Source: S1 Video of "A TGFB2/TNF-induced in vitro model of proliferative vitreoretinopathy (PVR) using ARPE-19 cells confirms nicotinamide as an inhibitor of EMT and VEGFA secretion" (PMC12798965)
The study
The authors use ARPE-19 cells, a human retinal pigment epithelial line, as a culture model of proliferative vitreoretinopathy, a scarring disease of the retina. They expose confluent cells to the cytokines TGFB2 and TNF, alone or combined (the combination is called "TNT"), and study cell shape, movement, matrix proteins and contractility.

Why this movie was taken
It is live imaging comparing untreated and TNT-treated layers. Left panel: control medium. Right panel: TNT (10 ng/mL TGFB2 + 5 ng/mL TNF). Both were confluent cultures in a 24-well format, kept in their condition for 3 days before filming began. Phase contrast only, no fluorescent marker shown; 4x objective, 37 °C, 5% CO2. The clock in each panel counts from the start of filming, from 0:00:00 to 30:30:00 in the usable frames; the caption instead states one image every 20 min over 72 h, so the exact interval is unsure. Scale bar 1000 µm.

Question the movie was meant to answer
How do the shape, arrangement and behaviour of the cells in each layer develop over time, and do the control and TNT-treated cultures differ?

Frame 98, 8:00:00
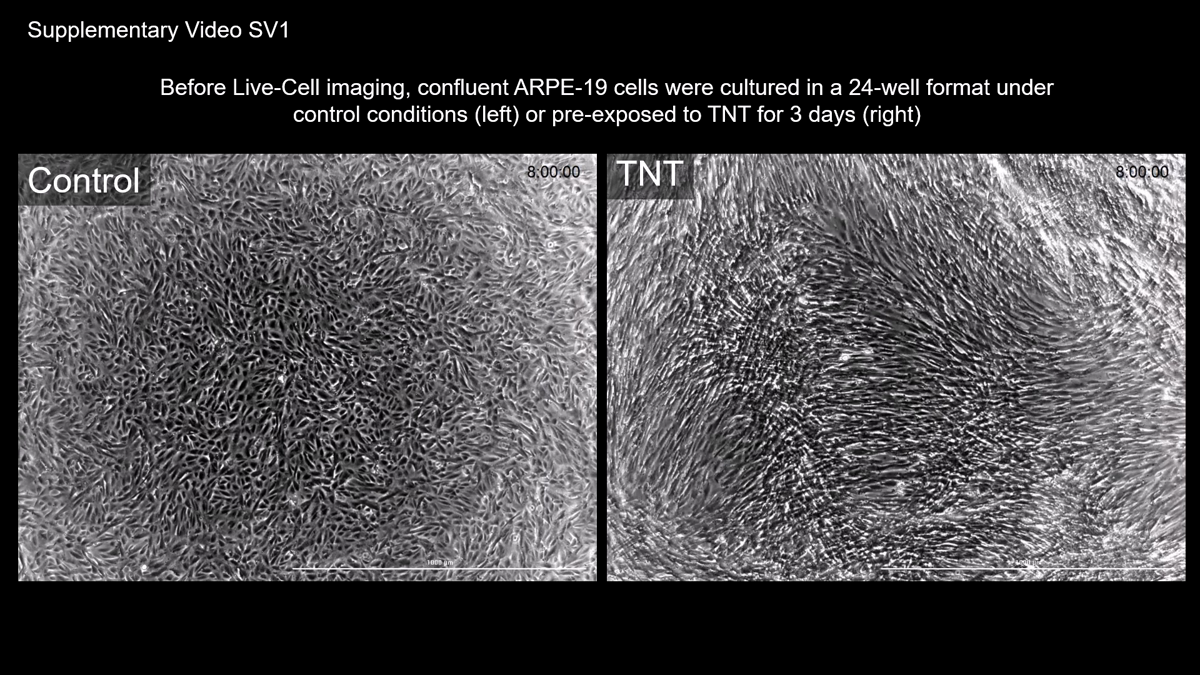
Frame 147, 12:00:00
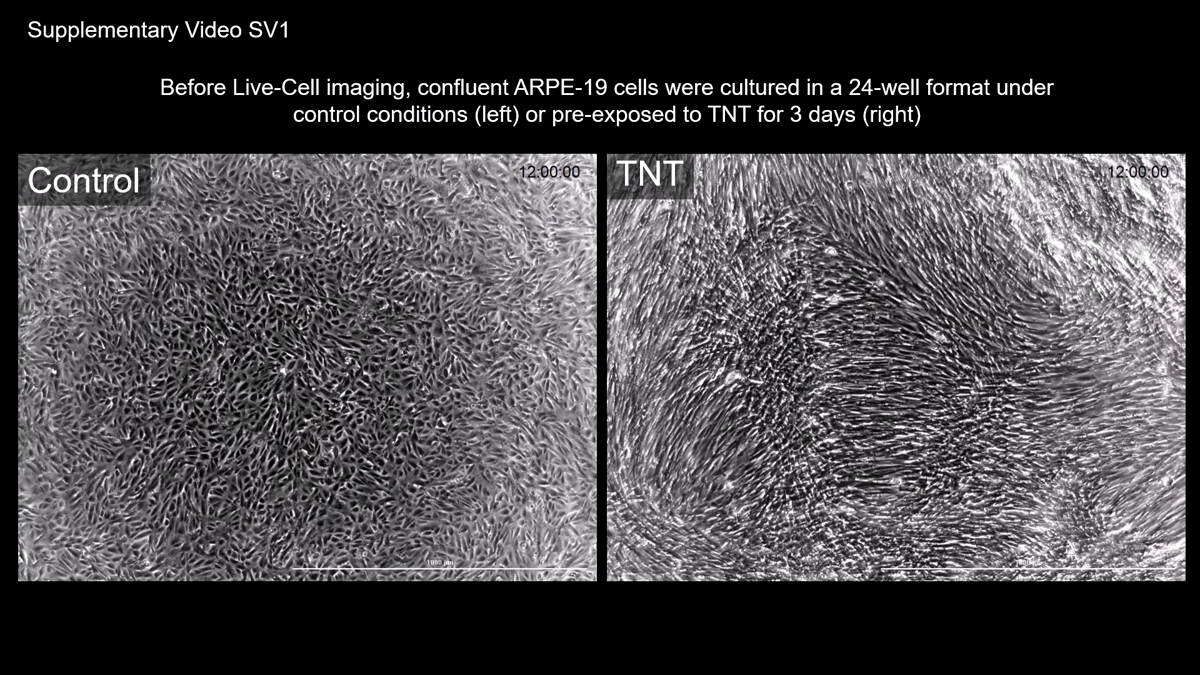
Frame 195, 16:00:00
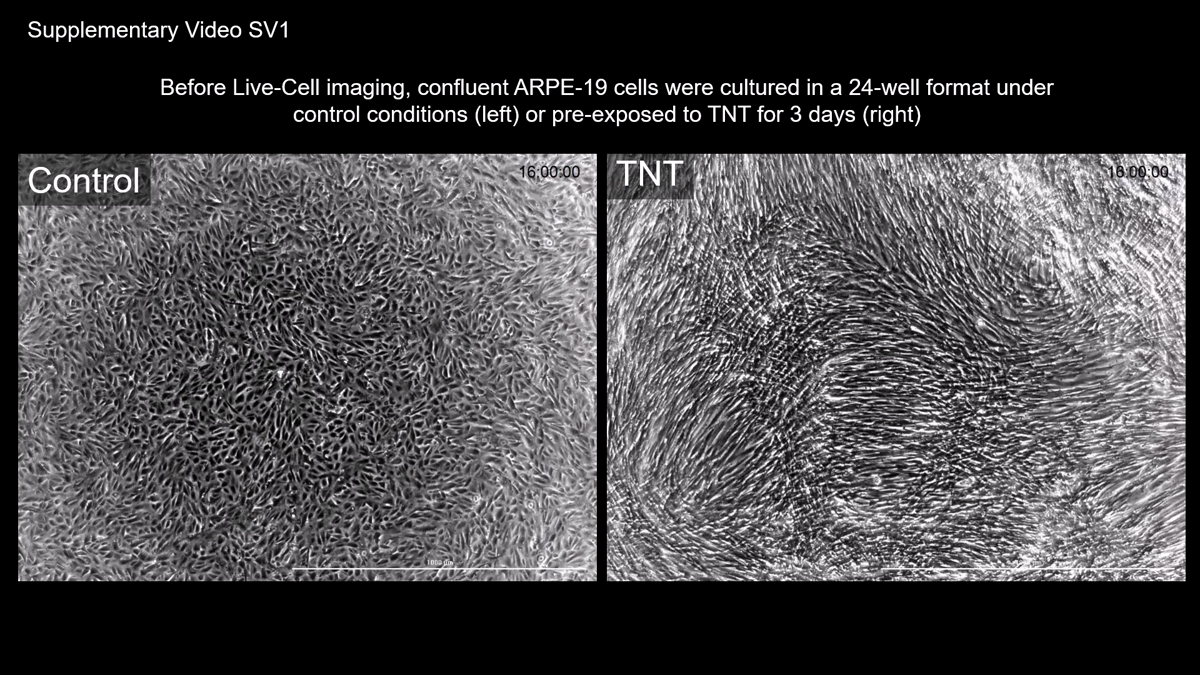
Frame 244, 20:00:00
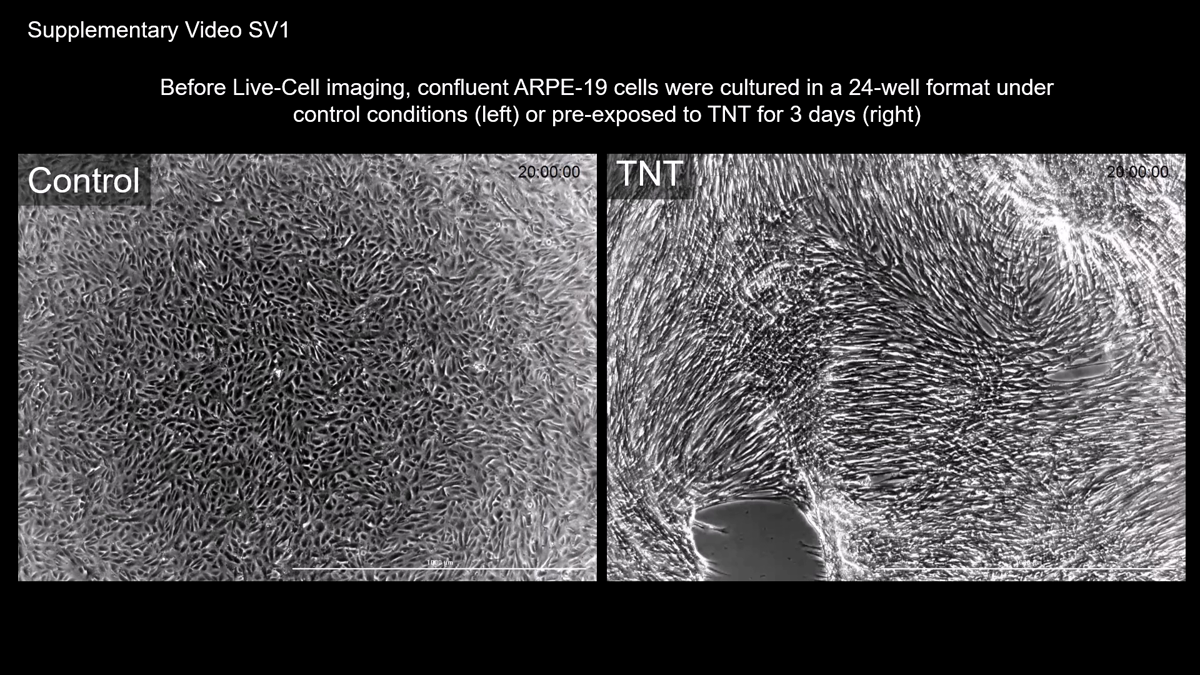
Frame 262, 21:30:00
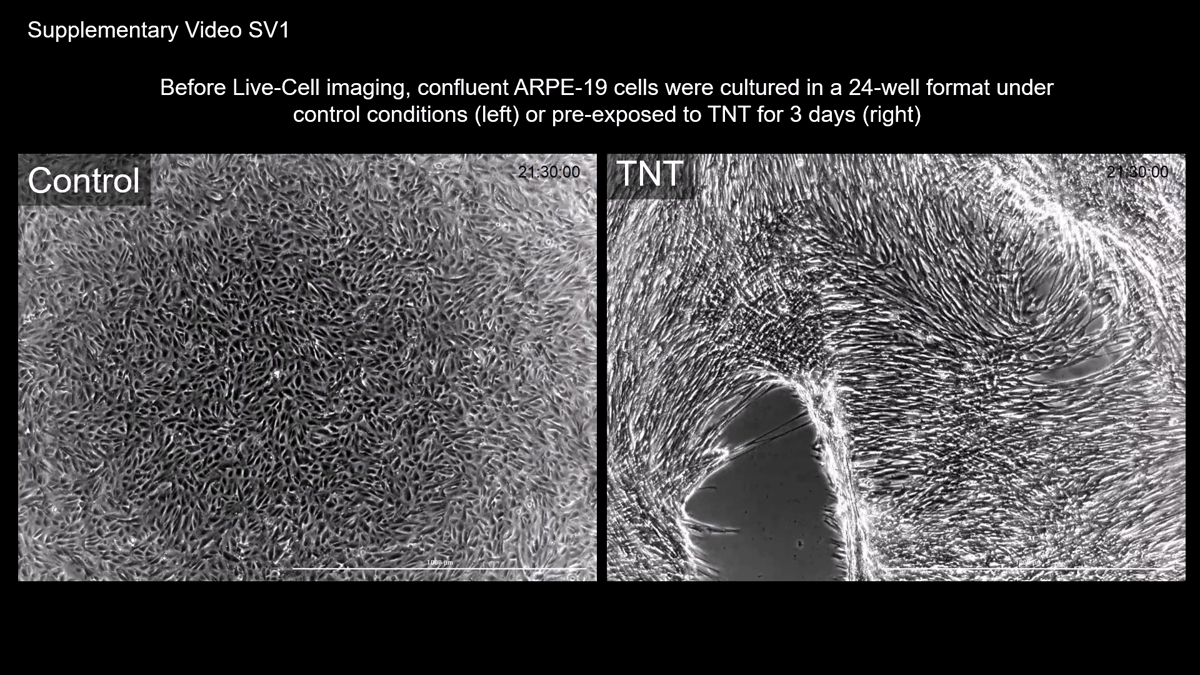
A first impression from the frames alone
A whorl forms hours in advance at the site of the second hole. Cells begin curving around one spot by about 12:00, form a distinct whorl by 16:00, stretch thin around small openings by 21:30 and open a smooth oval hole at the core by 22:30. An orientation defect is thus visible about ten hours before rupture and marks its place. Defects are known to organise stress and density in other aligned cell layers; here a defect would be a rupture site. Only one clear example exists, and the first tear may already have changed the load.

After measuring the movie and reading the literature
A curl of cells beside a later hole
In one contracting layer of retinal pigment cells, a comet-shaped curl settled about four to six hours before a hole opened beside it, but accumulated stretching matched all four openings tested whereas nearness to a curl matched only one.

What could not be tested comes first: no force was measured, no defect was imposed, and this is one well with one comet-and-hole pair. Cause is open.

Retinal pigment cells treated with TGFB2 and TNF become spindle-shaped, align and pull. The first reader saw a whorl marking the second hole's place ten hours ahead.

The bend is real but is a comet-shaped +1/2 defect: arched cells below, cells running up into a bright band above. Shallow curving appears early, yet the defect is settled only at 16-18 h: at the coarse scale 0% of images before 8 h, 38% at 8-16 h, 88% at 16-18 h, 100% after. Its core wanders about 345 um. In 8-12 h the nearest such defect was no closer to the future hole than to a random point; by 16-19.5 h it was 81 um away, nearer than for 98% of random points. The lead is four to six hours. The hole, first segmented at 22:30, opens about 165 um from the core on the tail side, in cells thinned to strands.

I then scored every opening I could place before 22:30: slit, first tear, small gap and hole 2. Only 1 of 4 lay unusually near a +1/2 defect in the preceding six hours (6-9% of random points closer, against 19-36% for the others). By contrast, stretch accumulated by the tissue parcel over six hours was in the 90-100th percentile at 4 of 4. This favours stretch over defects, with limits. Three openings are neighbours, the later windows include the first tear, and stretch at the fixed hole point, without following the tissue, ranked low (4th-25th percentile before 19.25 h). I chose the parcel-following measure after seeing that failure.

The stretch has a visible partner: the bright band shrinks from the first hours while tissue below it expands, and flow reaches about 30 um/h before the first tear at 19:30 and roughly doubles after. The comet does not travel with the cells. I infer that it is the shape of cells being drawn into a contracting edge.

The control field has many short-range defects and no tear. Nuclear and track movies show no comparable hole.

The authors attribute detachment to contractile aggregates pulling the sheet but analyse neither orientation nor strain. Contraction-driven holes are known in smooth-muscle sheets, and defect-linked holes in epithelial simulations. What remains new is a single example in this cell model.

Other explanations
(1) The defect concentrates stress and seeds the hole: about 15%. For: hole 2 lies 34-36 px from the nearest +1/2 over the last 6 h (6-9% of random points closer; 15-19% over the last 2 h). Against: slit 70-78 px (25-31%), first tear 87-94 px (30-36%), small gap 60-74 px (19-21%). Of three long-lived +1/2 sites, one had a hole beside it; the mid-column one (33-100% of images by window) opened none before 22:15, and the lower-left one, there from the first frame, had the first tear near but not at it. The later lower-right hole entered from outside the field, where +1/2 were nearly absent in the windows scored up to 22.25 h. A -1/2 was near the small gap at 6 h lead (31-47 px, 6-9%), so charge is not settled.
(2) The first tear shifted load and caused hole 2: about 10% as main cause. Comet, stretch and slit precede it, but flow about doubles afterwards.
(3) Drift, focus, display or toxicity: about 5%. Flow has opposite divergence in different parts of the panel. Control shows many short-range defects (17-34 per image at the coarse scale) and no tear in this one field (frame sheets). Toxicity is disputed by the authors with pilot propidium iodide data.

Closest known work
Nearest: PMC10008632 (opened by passages): smooth-muscle multilayers contract, a strained hole opens and grows like brittle fracture, then clusters tear off. Same: rupture sequence. Differs: cell type; passages read do not link hole position to an orientation defect.
PMC13469578 (opened by passages): simulated monolayers in which pairs of +1/2 defects moving apart localise strain and nucleate holes; cites Sonam et al. 2023 (PMC7614076, not in the open collection) for defects before holes in MDCK on soft substrates. Same: defects and strain precede holes. Differs: extensile simulated epithelium and defect pairs; here one +1/2 beside a contracting band.
PMC13274700 (opened by passages): aligned fibroblast sheets contract on detachment; no defect-seeded rupture in the passages read.
PMC10019763 (search abstract only): +1/2 defects and crisscross bilayers in myoblasts.
Left as new: one example in a TGFB2/TNF-treated ARPE-19 layer.

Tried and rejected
A ten-hour lead at a fixed spot: rejected (core wanders about 345 um; settled only at 16-18 h). 'Hole at the core': rejected (about 165 um away). Defect proximity as a general predictor: 1 of 4 openings. Fixed-point divergence as predictor: failed for hole 2 (4th-25th percentile before 19.25 h), though core, slit and first-tear site ranked 96-98 at 16-19.25 h; replaced by parcel-following dilation, a choice made after that failure. S2: +1/2 not enriched in thin areas (median density percentile 0.32-0.85), -1/2 lower (0.03-0.48), noisy field with coherence 0.09-0.17. Searches: five queries only.

